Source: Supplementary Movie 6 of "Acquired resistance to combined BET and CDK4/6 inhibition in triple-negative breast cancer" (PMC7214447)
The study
The authors treat triple-negative breast cancer cell lines with the BET inhibitor JQ1, the CDK4/6 inhibitor palbociclib, or both, and study growth, DNA content, cell division and drug resistance.

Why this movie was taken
It belongs to a live-imaging set comparing SUM159 cells in DMSO, JQ1, palbociclib or both drugs; this one shows cells in JQ1 + palbociclib. Green is H2B-GFP (histone, marks chromatin); red is membrane-TdTomato (plasma membrane). Single panel, 20X objective, one image every 10 min (the file holds more frames than that interval would give). The printed clock is hh:min after treatment began, from 16:30 to 29:20. Filming started right after drug addition and ran 48 h, so this is an excerpt. The large grey arrow was added by the authors to point at the cell of interest. No scale bar is given, and the drug doses for this imaging are not stated explicitly.

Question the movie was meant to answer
How do the chromatin and the outline of a cell exposed to both drugs behave over these hours, and how does this bear on cell division?

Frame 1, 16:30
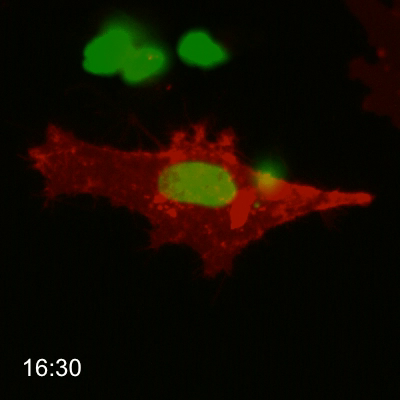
The system is a SUM159 triple-negative breast cancer cell whose division is being pressed at two control points. Normally CDK4/6 phosphorylates RB and frees E2F to drive entry into S phase; after replication, chromatin condenses, the spindle separates the chromosomes, and an actomyosin ring pinches the cell in two. Palbociclib blocks CDK4/6, while JQ1 displaces BET proteins such as BRD4 from acetylated histones, dampening transcription that can include genes needed for growth and division. H2B-GFP and membrane-TdTomato will show whether this cell stays arrested, divides, or separates its chromatin without completing cytokinesis.

After 16.5 h of both drugs the central cell is in interphase: its H2B-GFP fills one smooth, oval nucleus, with no condensed chromosomes, and the darker patches inside are probably nucleoli. Interphase alone does not distinguish G1 arrest from S or G2. The cell is alive-looking, spread and adherent, with a broad edge at one end, a tapered process at the other and ruffle-like protrusions beside the nucleus. Membrane-rich patches around the nucleus are probably endosomal or Golgi compartments, or folded surface membrane. A small H2B-GFP speck outside the nucleus could be a micronucleus from an earlier faulty mitosis, or debris. Neighbouring nuclei show little membrane reporter, probably reflecting uneven expression.

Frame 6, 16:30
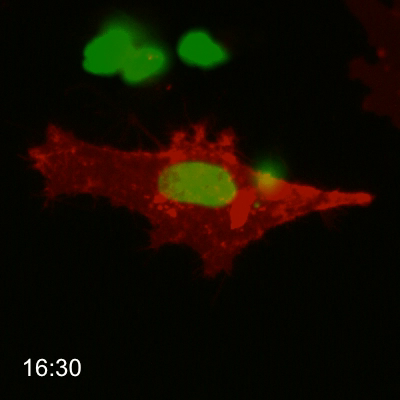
The cell has not visibly changed, and it could not be expected to: the clock still reads 16:30, so these frames repeat a single time point, and no biological time has passed. The H2B-GFP nucleus remains an uncondensed interphase oval, and the membrane-TdTomato outline keeps the same spread edge, ruffle-like protrusions and tapered process. This stillness is therefore not evidence for arrest by palbociclib and JQ1, nor for stalled protrusions. Whether the cell is held before S phase or is already on its way to mitosis can only be judged once the clock advances.

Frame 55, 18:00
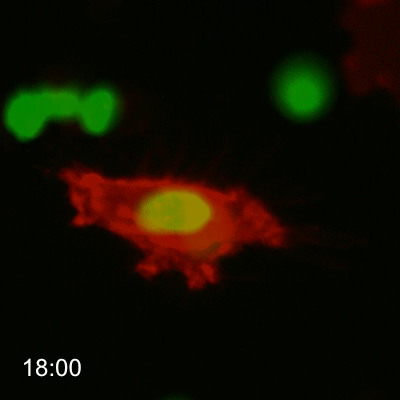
The cell is still in interphase and alternates between stretching out and pulling in, probably as adhesions form and release under actomyosin contraction. It stays long until 17:10, with its broad edge and tapered process intact. Within 10 min its span falls by about a third, leaving thin membrane-TdTomato strands that are probably retraction fibres still stuck to the substrate. As the cell body shortens, membrane reporter brightens around and over the nucleus, as expected if the cell becomes thicker and its membrane folds.

The withdrawal reverses twice: the cell re-extends at both ends by 17:30, is compact again at 17:40, re-extends at 17:50 and is shorter at 18:00. That fits ordinary migration and protrusion turnover. Early mitotic rounding is possible, but H2B-GFP still fills a smooth oval with no visible chromosomes; the softer texture at 18:00 is probably partly defocus and partly signal reaching its display limit. Both drugs have therefore not frozen the cytoskeleton, and cell-cycle stage remains open.

The hazy H2B-GFP body beside the nucleus shifts around with the cell, so it may be an attached or engulfed chromatin fragment.

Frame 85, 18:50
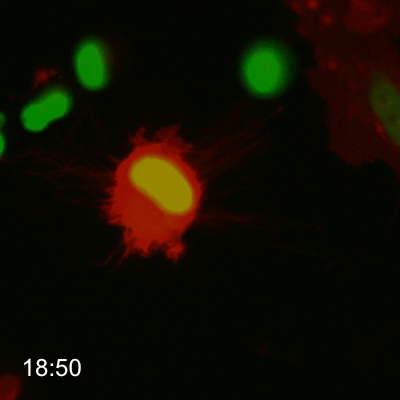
The cell keeps remodelling its protrusions, then pulls almost completely into a ball. Between 18:00 and 18:30 it extends and withdraws ruffled lobes on several sides, and by 18:40 it stretches along a new diagonal axis. Within the next 10 min both ends collapse, leaving a compact body ringed by fine membrane-TdTomato strands. These are probably retraction fibres, tethers left as actomyosin contracts and adhesions let go.

Such rounding is typical of mitotic entry, but H2B-GFP still fills a smooth-edged oval with no separate chromosomes. Its texture has become uniform, but saturation or overlying membrane in the thicker cell could hide early condensation. Migratory contraction therefore remains as likely as prophase; whether the cell re-spreads or its chromatin condenses will decide.

The nucleus turns with the cell and at 18:10 and 18:30 is bean-shaped, with its concave side facing the hazy body. The haze is out of focus and spills past the membrane outline at both times, so it may lie above or below the cell, perhaps as attached chromatin debris; crowded organelles could equally dent the nucleus.

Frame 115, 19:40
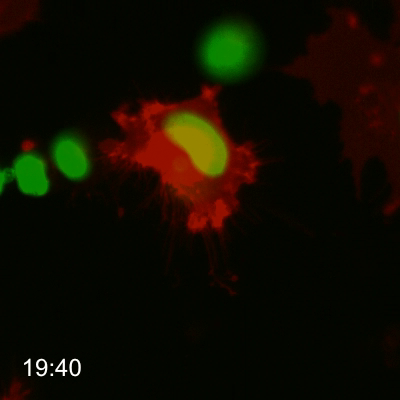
The cell re-spreads instead of entering mitosis, so the rounding at 18:50 was most likely a contraction within its migration cycle. A ruffled lobe is back by 19:00; the cell pushes out fringed edges at 19:10, stretches along a new axis at 19:30, then partly withdraws into several lobes by 19:40. Fine strands left behind its withdrawn edges fit repeated adhesion and release, probably driven by alternating actin-based protrusion and actomyosin contraction without a lasting front. H2B-GFP stays in one smooth-edged nucleus, with no chromosomes emerging 50 min later, which argues against the prophase option left open earlier.

As the cell flattens, membrane-TdTomato clears from part of the nucleus but remains dense on its concave side, where Golgi and endosomes probably cluster. The nucleus is clearly bean-shaped at 19:40, probably indented by this crowded region. A small round H2B-GFP speck, matching the one seen at the start, sits in this cytoplasm from 19:10 and is probably inside the cell, whereas the larger haze crosses the cell edge at 19:10 and may lie outside.

Motility thus persists in both drugs; G1 arrest remains unproven.

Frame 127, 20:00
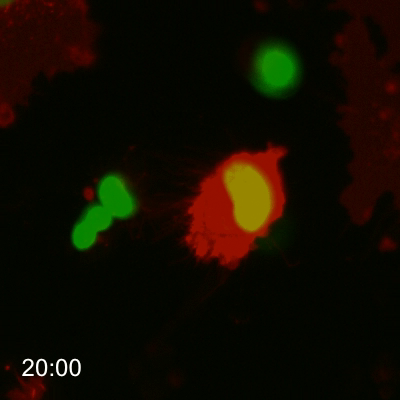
The cell contracts again without entering mitosis, repeating the spread-and-collapse cycle seen around 18:50. At 19:50 it still carries ruffled lobes on several sides. By 20:00 most have been drawn into a compact body with one short projection, and membrane-TdTomato is dense over the whole cell, as expected when a cell thickens and its surface folds. Fine strands beside the withdrawn edge are probably retraction fibres. Most of the apparent travel is shared by neighbouring cells, so it is not migration.

The nucleus swings one way, then back, probably carried by cortical and cytoskeletal forces, yet stays a smooth-edged bean with no chromosomes visible. Its concave side still faces the membrane-rich cytoplasm.

The diffuse H2B-GFP haze now lies mostly beyond the cell's edge, away from that concavity, so it is probably outside, perhaps floating or loosely attached chromatin debris, and crowded organelles better explain the dent.

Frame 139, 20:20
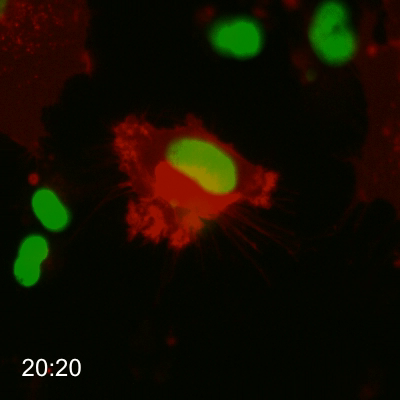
The cell spreads again within 10 min of its collapse, so the contraction at 20:00 was also part of protrusive cycling and not mitotic rounding. By 20:10 ruffled lobes have pushed out on several sides. By 20:20 they sit in three separate sectors, with drawn-in edges between them and long membrane-TdTomato strands along one side, probably retraction fibres. Actin-driven protrusions probably compete for the same membrane and cortical tension, so no single front wins.

As the cell flattens, membrane reporter clears from the convex part of the nucleus and stays dense at its concave face, supporting a crowded organelle region there. H2B-GFP remains in one smooth-edged interphase nucleus.

The small round H2B-GFP speck is still in this cytoplasm at 20:10 and 20:20; keeping company with the nucleus for hours favours a micronucleus, though engulfed chromatin is possible. The separate haze straddles the cell's margin, as debris lying over or under the edge would.

The touching neighbouring nuclei separate, but without condensed chromosomes this is movement, not division.

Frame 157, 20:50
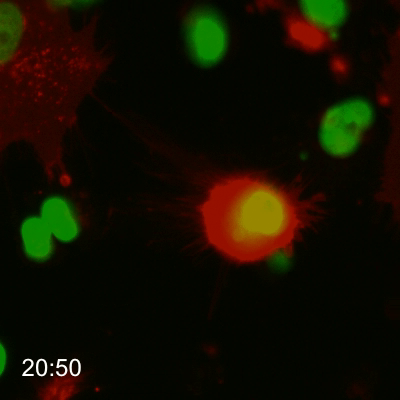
The cell stretches into a polarised shape and then rounds up more completely than at any earlier point. By 20:30 its scattered lobes have given way to straight, taut edges, and by 20:40 it pulls out a long process toward a neighbour. Within 10 min that process is gone and the body has sprung away from it, leaving a faint trail and radial membrane-TdTomato strands, probably retraction fibres. The speed suggests tension released when adhesions let go, with actomyosin then drawing the cell into a ball.

This shape reopens the question of mitotic entry. The nucleus has lost its bean outline and looks rounder and smaller, with an H2B-GFP halo, but no chromosomes are resolved. A nucleus freed from flattening, partly out of focus in a thick cell, would look the same.

The separate H2B-GFP body travels with the cell yet sits outside its main outline, so it is probably attached debris.

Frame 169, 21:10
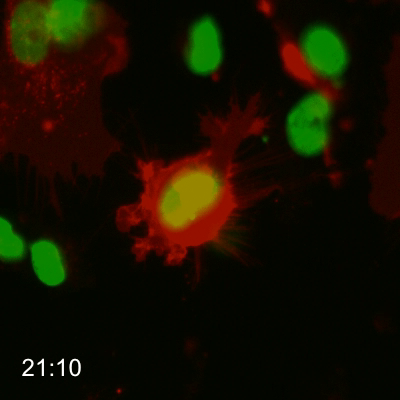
The cell re-spreads within 10 min of its tightest rounding, so 20:50 was another contraction and not mitotic entry. The nucleus lengthens back into one smooth H2B-GFP oval with no chromosomes, as expected if flattening of the cell presses on it again.

Two kinds of protrusion now work at opposite ends. By 21:00 a thin, flat sheet reaches toward a neighbour, probably pushed out by branched actin. By 21:10 a fanned sheet on a narrow stalk points in a new direction, and membrane-TdTomato strands, probably retraction fibres, mark the abandoned side. The opposite edge grows rounded lobes with bright rims, which could be curled ruffles or pressure-driven blebs. Their persistence without shrinkage or nuclear fragmentation argues against apoptosis so far.

Membrane reporter thins over one nuclear end at 21:00 and mainly the other at 21:10, so the overlying folds rearrange quickly. The separate H2B-GFP haze becomes faint streaks among the strands, fitting debris stuck to them.

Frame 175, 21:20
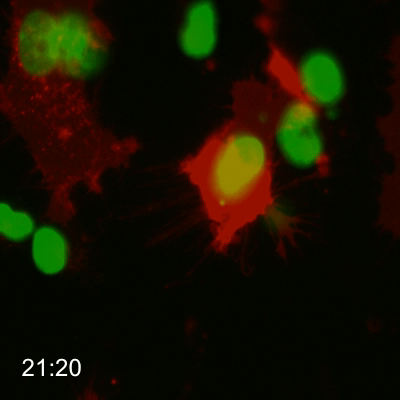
The cell now turns protrusion into net movement: its body and nucleus advance by most of a nuclear length in 10 min toward the fanned sheet present at 21:10. Neighbouring nuclei do not share this shift, so it is migration rather than stage drift. The sheet has broadened into a thin, smoother lamella, probably driven by branched actin and anchored by new adhesions, while actomyosin probably pulls the rear forward. The rim-bright lobes behind are gone, replaced by a taut, tapered tail and long membrane-TdTomato strands, probably retraction fibres. Their rapid resorption further weakens an apoptotic reading.

The nucleus stays a single smooth H2B-GFP oval without chromosomes, and membrane reporter thins over its leading end, where the cell probably flattens. A small H2B-GFP speck keeps its place at the nucleus's rear as the cell moves, favouring a micronucleus, though engulfed debris remains possible. The larger haze also follows, beside a spiky membrane tuft, so it is probably attached to the cell.

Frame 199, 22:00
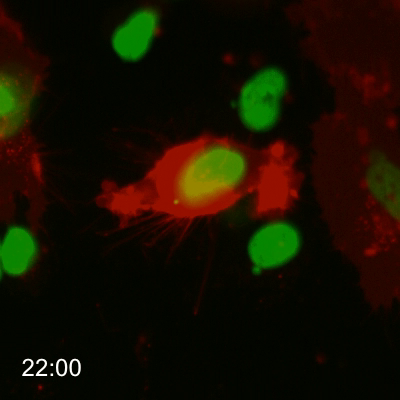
The cell abandons the advance of 21:20, then migrates another way, so its polarity is short-lived. By 21:30 the thin lamella has gone, lobes bulge on the opposite side and the nucleus has shifted back from the former front. By 21:50 processes reach toward the paired neighbours, and by 22:00 the nucleus has advanced by over half its length relative to stationary debris. The lobed projection and long strands behind are probably a still-anchored tail and retraction fibres, with traction at the front and actomyosin drawing the body forward.

The membrane-TdTomato-rich body at this front is not a new lamella: it already lay between the neighbours at 21:20 and has no visible nucleus, so it may be a cell fragment or another cell's process. The cell closely approaches it; fusion is unproven.

H2B-GFP stays in one smooth nucleus without condensed chromosomes. The small speck travels with the cell, still fitting a micronucleus. A neighbour's nucleus carries a similar bud, perhaps from an earlier segregation error.

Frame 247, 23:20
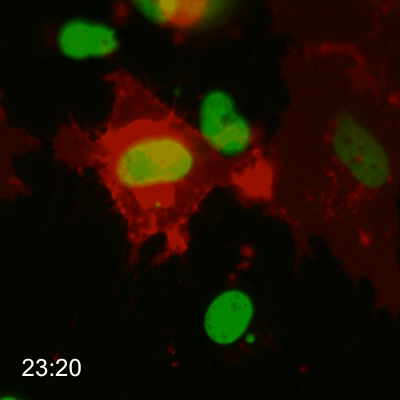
The cell goes through one more contraction and then flattens more broadly than in recent hours, still without entering mitosis. By 22:20 it has rounded up and left the membrane-rich body behind, so the close approach at 22:00 was not fusion. It stretches by 22:40, shortens by 22:50, then spreads for 30 min. At 23:20 thin membrane-TdTomato sheets reach out on several sides, probably pushed by branched actin and held by new adhesions while contractile tension eases. H2B-GFP stays in one smooth nucleus, which lengthens and sharpens as the cell flattens.

The membrane-rich body stays near the bean-shaped neighbouring nucleus, but the focal cell's sheet appears to touch it again by 23:20, so its owner is undecided.

The H2B-GFP speck sits in dense cytoplasm clearly apart from the nucleus, favouring a micronucleus over a nuclear bud, though engulfed chromatin remains possible. The other neighbour's bud also detaches visibly from its nucleus yet stays close, so it too is probably a micronucleus.

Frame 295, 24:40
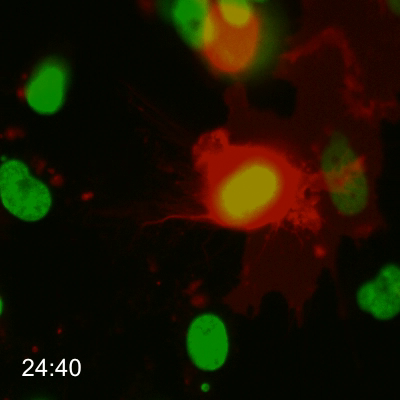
The cell polarises and migrates onto its large, flat neighbour, again without entering mitosis. From 24:00 its edges pull taut into a triangle, and by 24:20 a process fans out over the neighbour's sheet. In the next 20 min the nucleus travels more than its own length toward it while the neighbour's nucleus barely moves, so this is migration. A rounded body and long membrane-TdTomato strands behind suggest that front traction and actomyosin contraction tore the rear adhesions free. Overlapping the neighbour suggests weak contact inhibition of locomotion.

H2B-GFP stays in one smooth nucleus; its blur at 24:40 fits a thicker cell, with no chromosomes resolved. The micronucleus-like speck stays close to the nucleus until 24:30, then is probably hidden.

The bean-shaped neighbour crosses the focal cell by 23:40, but the membrane-rich body stays behind and joins the focal cell's outline, so it may be a thick focal-cell lobe or an adhering fragment.

Another neighbour has rounded up and sits out of focus without dividing, so rounding alone will not prove mitosis.

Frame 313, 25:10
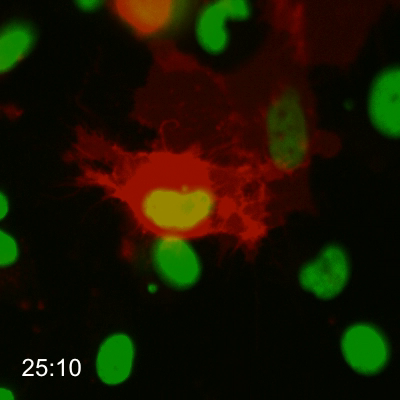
The cell stays rounded until 24:50, then re-spreads with its polarity reversed, still without entering mitosis. By 25:10 the former tail side has fanned into a spiky protrusion, while a lacy membrane-TdTomato network still lies over the flat neighbour on the opposite side. Actin-driven protrusion probably resumed wherever adhesions survived. The nucleus backs away from the flat neighbour's nucleus by about half its length, while another neighbour moves in until their nuclei almost touch. The flat neighbour also withdraws the sheet beneath the focal cell, so contact inhibition may be stronger than I suggested at 24:40, although free protrusive cycling could look the same.

As the cell spreads, the H2B-GFP nucleus goes from a smooth oval to a sharply edged bean, with no chromosomes resolved, so the 24:40 blur was thickness or defocus. Its concavity again faces dense, probably organelle-rich cytoplasm. A small H2B-GFP speck reappears in this notch, fitting the micronucleus that was hidden earlier, although a nuclear bud is not excluded.

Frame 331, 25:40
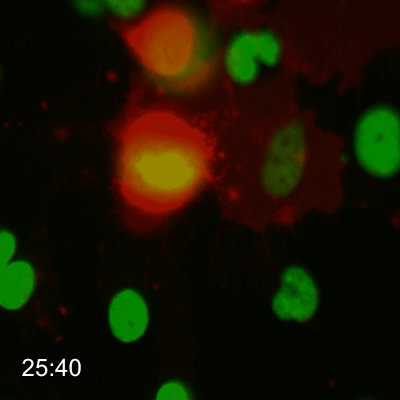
The cell draws in nearly all its protrusions and becomes a ball, reopening the possibility of mitosis without establishing it. By 25:20 the lacy network over the flat neighbour has withdrawn while one fanned process survives; by 25:30 that has gone too. The cell is still rounded at 25:40, with small membrane-TdTomato fragments and strands beside it, as expected if actomyosin contraction outpaces adhesion release.

The nucleus is still a sharply edged bean at 25:20, so retraction begins before any visible chromatin change. H2B-GFP then forms a compact core within a broad halo, turning as the cell moves. Neighbouring nuclei stay sharp, so the halo is probably out-of-focus light from a nucleus lifted in a thick cell. Condensed chromosomes could hide in it, but no plate or separating masses are resolved, and earlier contractions reversed.

The closely apposed neighbour moves away by about a nuclear length, its micronucleus following. The flat neighbour's sheet remains broad where the network lifted, weakening my 25:10 argument for contact inhibition.

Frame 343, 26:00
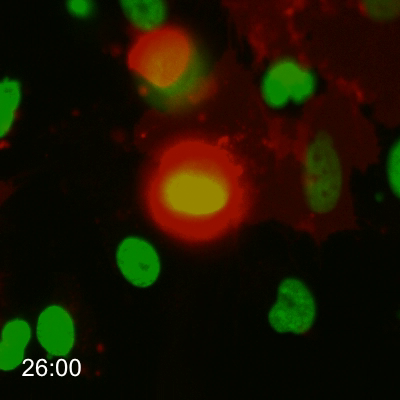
The cell stays rounded and becomes almost spherical, which makes mitotic entry more likely than in its earlier contractions. Rounding now spans 25:30 to 26:00, whereas most earlier collapses reversed within about 10 min. By 26:00 the trailing lobe has gone and membrane-TdTomato forms a nearly even rim, as expected when a stiffening actomyosin cortex and internal pressure round a cell. The cell also nearly stops moving relative to nearby debris, while a neighbouring nucleus advances at least about a nuclear length, so the drugs have not halted motility generally.

H2B-GFP loses much of its halo and becomes a sharper, elongated central mass ringed by chromatin-free cytoplasm. This could be condensing chromosomes or a tilted metaphase arrangement, but the mass is broad and signal saturation hides its texture, so a compact interphase nucleus remains possible. No separating chromatin or cleavage furrow is visible. Anaphase would establish division; re-spreading around a single oval nucleus would favour another contraction.

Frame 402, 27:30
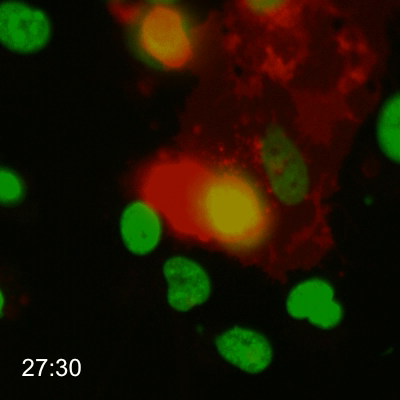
The cell stays rounded until 27:10, then breaks symmetry without visibly dividing. Rounding has by then lasted about 100 min, whereas the DMSO-treated cell filmed in the same series goes from rounding to furrowing in about 30 min; this fits a delayed mitosis better than migratory contraction. While membrane-TdTomato forms an even rim, the H2B-GFP mass loses its smooth oval: it is notched at 26:30-26:40 and angular with a straight edge by 27:10. Unevenly gathered, turning chromosomes would look like this. The mass never narrows to the thin plate of the control cell, and saturation hides its interior, so condensation is probable, not proven.

By 27:20 the chromatin has moved to one end, and by 27:30 the cell is nearly twice as long as wide, with all visible H2B-GFP toward the flat neighbour and a membrane-rich body without chromatin opposite. Only a shallow indentation lies between them, not a deep furrow. Cortical contraction may be reshaping the cell while the chromatin stays together, through slippage or failed segregation; an interphase nucleus shifting, or a second set out of focus, is not excluded.

The bilobed neighbour passes across the flat one, so motility persists.

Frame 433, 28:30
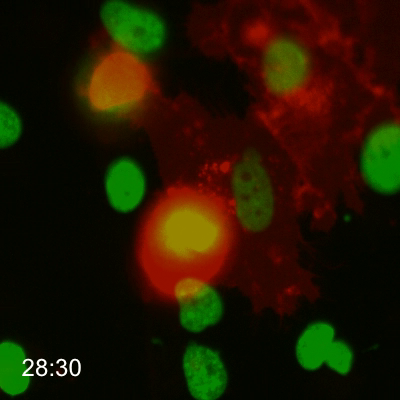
The cell undoes its strong asymmetry without cleaving, but never quite regains its earlier even sphere. By 27:40 the membrane-TdTomato-rich end has been drawn back into the main body. From 27:50 the cell is egg-shaped, tapering toward a small neighbour; the point softens by 28:30. The 27:30 elongation was therefore a transient cortical deformation, not a completed cytokinesis, and no second chromatin mass emerges.

H2B-GFP remains one off-centre mass, broad at times and slightly indented at 28:30, but glare from the thick cell hides its texture. The cell has now been drawn up and unspread for about 3 h, far longer than the roughly 30 min from rounding to furrowing in the DMSO-treated cell of this series. This could be a prolonged mitotic arrest with chromosomes that have not segregated, slippage back to one nucleus, or a poorly attached interphase cell. The chromatin's wandering position fits each. A rounded, out-of-focus neighbour has also stayed unspread for over 4 h, so duration alone does not settle it. Intact membrane and unfragmented chromatin give no clear sign of apoptosis.

The bilobed neighbour's lobes draw apart to a narrow junction without visible condensation, suggesting nuclear deformation or two touching nuclei, not mitosis.

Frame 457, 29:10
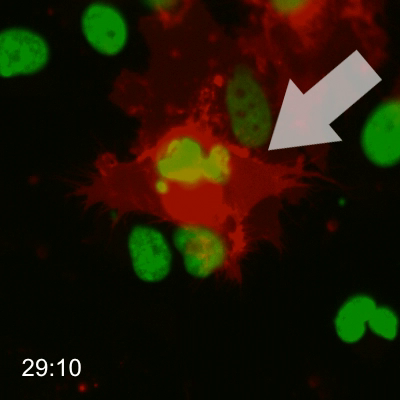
The cell leaves its long rounding as one cell with an abnormal nucleus, which strongly favours failed mitosis over another migratory contraction. It stays compact until 28:50, its chromatin again off to one side at 28:40, puts out short spikes by 29:00, and by 29:10 spreads broad membrane-TdTomato sheets with filopodia-like tips on both sides, presumably as the cortex relaxes and adhesions reform. H2B-GFP, a single oval or bean before rounding, now shows a large lobed mass, a smaller lobe beside it and a small separate body. No furrow or daughter cell has appeared.

The likeliest route is mitotic slippage, in which cyclin B1 is degraded and cells exit mitosis without proper segregation (known from other cells, PMC7098889); nuclear envelope would then reform around unevenly grouped chromosomes. Segregation followed by failed cytokinesis could also give this nucleus, since glare hid the chromatin. The separate body covers several times the area of the earlier speck and is far brighter, so it is probably a newly formed micronucleus. Spreading argues against apoptosis.

A poorly attached interphase cell is now less likely. If this was mitosis, the cell was not held in G1 and probably keeps doubled DNA, which is not measured here.

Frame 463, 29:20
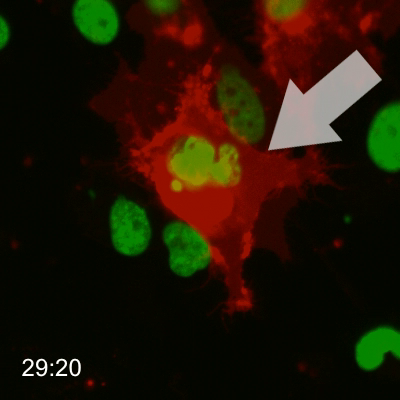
The cell continues its return to an adherent, interphase-like state without dividing. By 29:20 it has drawn in one of its two broad sheets and pushed a long, ruffle-tipped process past the paired neighbours, while another protrusion reaches over the flat neighbour. Actin-driven protrusion has probably resumed as mitotic cortical tension fades. Membrane-TdTomato is still dense in a rounded mass beside the nucleus, so the cell is probably still thick there and only partly re-spread.

H2B-GFP keeps the same abnormal layout as it sharpens: a large lobe, a smaller one joined at its base and a separate round body, probably a micronucleus. The smaller lobe now shows dark holes, perhaps nucleoli or gaps between chromosome groups enclosed together. Membrane-TdTomato shows no furrow or partition between the lobes, which supports mitotic exit without cytokinesis. Slippage remains likelier than segregation followed by failed cytokinesis, but neither is resolved. The cell has probably kept its replicated DNA; whether the drugs caused the failure needs control cells.

The bilobed neighbour's nucleus is now a broadly continuous kidney shape, favouring one deformed nucleus over two touching ones.

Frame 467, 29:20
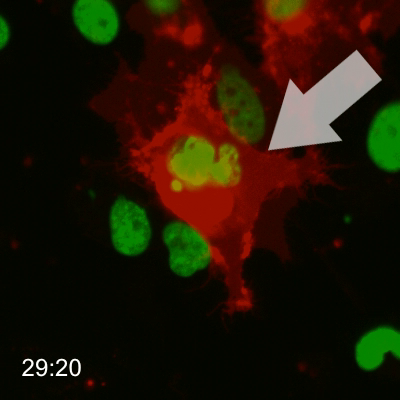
The cell has not visibly changed, because the clock still reads 29:20 and these frames hold the movie's last time point. The stillness therefore says nothing about whether the lobed H2B-GFP nucleus, its separate small body or the new protrusions are stable.

The excerpt thus ends with one living, adherent cell that stayed drawn up and unspread for about three hours and emerged undivided with an abnormal nucleus. Failed mitosis, probably by slippage, remains the best explanation, although chromosome alignment and segregation were never resolved. If so, palbociclib plus JQ1 did not keep this cell from reaching mitosis, but it left without two daughters. Polyploidy needs DNA measurement, and blaming the drugs needs counts of many cells in control and single-drug conditions.

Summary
This SUM159 cell couples its chromatin cycle to its cortex: in interphase, actin-driven protrusion, adhesion and actomyosin contraction move it, and in mitosis a stiffened cortex should round it for chromosome segregation and cleavage. Palbociclib blocks CDK4/6 at G1 exit, and JQ1 displaces BET proteins from chromatin.

From 16:30 to 25:20 the cell kept one smooth H2B-GFP nucleus while it repeatedly spread, contracted and changed direction, often within 10 min. Nuclear shape tended to follow cell spreading, becoming oval or bean-shaped.

From about 25:30 the cell rounded, was nearly spherical by 26:00, and its chromatin turned notched and angular at 26:30-27:10. It elongated at 27:30 with all visible chromatin at one end, then stayed egg-shaped and unspread until 28:50. No plate, segregating chromosomes or deep furrow was resolved. By 29:10 it was re-spreading undivided, with one large nuclear lobe, a smaller joined lobe and a separate small body, still present at 29:20. Failed mitosis, probably slippage, explains this best.

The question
The movie answers this partly. It shows clearly that the cell stays drawn up for about three hours and returns to a spread outline without two daughters (25:30-29:20), and that its chromatin changes from one smooth nucleus to a lobed one with a separate body. In the series' DMSO movie a cell instead forms a thin chromosome plate and furrows about 30 min after rounding, giving two daughters. This suggests that the drug-treated cell reached mitosis, was delayed, then exited without cytokinesis. The authors' legend calls it a block in mitotic progression with karyokinesis failure, which fits slippage. The pixels alone cannot exclude segregation with failed cytokinesis, because saturation and glare hid the chromatin. In other cells, release from prolonged CDK4/6 inhibition causes replication problems and missegregation at the next mitosis (PMC8922273); whether this happens here with drug present is a guess. DNA content was not measured, and one cell cannot show that the drugs caused the failure. A neighbour also stayed rounded for over 4 h, so rounding alone is not proof.

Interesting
1. A small H2B-GFP speck accompanied the nucleus for hours before rounding (16:30-25:10), and a neighbour carried a similar body. If these are micronuclei, segregation errors preceded this event, perhaps before treatment. The body at 29:10 is several times larger and much brighter, so it is probably new. Confidence is moderate, since engulfed debris is possible. Lamin and DNA staining, plus filming from before drug addition, would test it.

2. The rounded cell briefly elongated, with chromatin at one end and a membrane-rich body opposite (27:20-27:40), then drew back. Another cell in both drugs (Supplementary Movie 5) also elongated, but with two separate chromatin masses, and then became one multinucleated cell. Here the event could be a failed cleavage attempt without segregation, or unstable cortical tension. Confidence is low. Confocal imaging of myosin, anillin or RhoA activity with tubulin would distinguish them.

3. The smaller nuclear lobe held dark holes at 29:20. Nuclear envelope may have enclosed scattered chromosome groups, leaving gaps, or the holes may be nucleoli. Confidence in abnormal nuclear shape is high, but low for its cause. Lamin B1, nucleolar and centromere markers, with a cyclin B1 reporter to detect slippage, would test this.

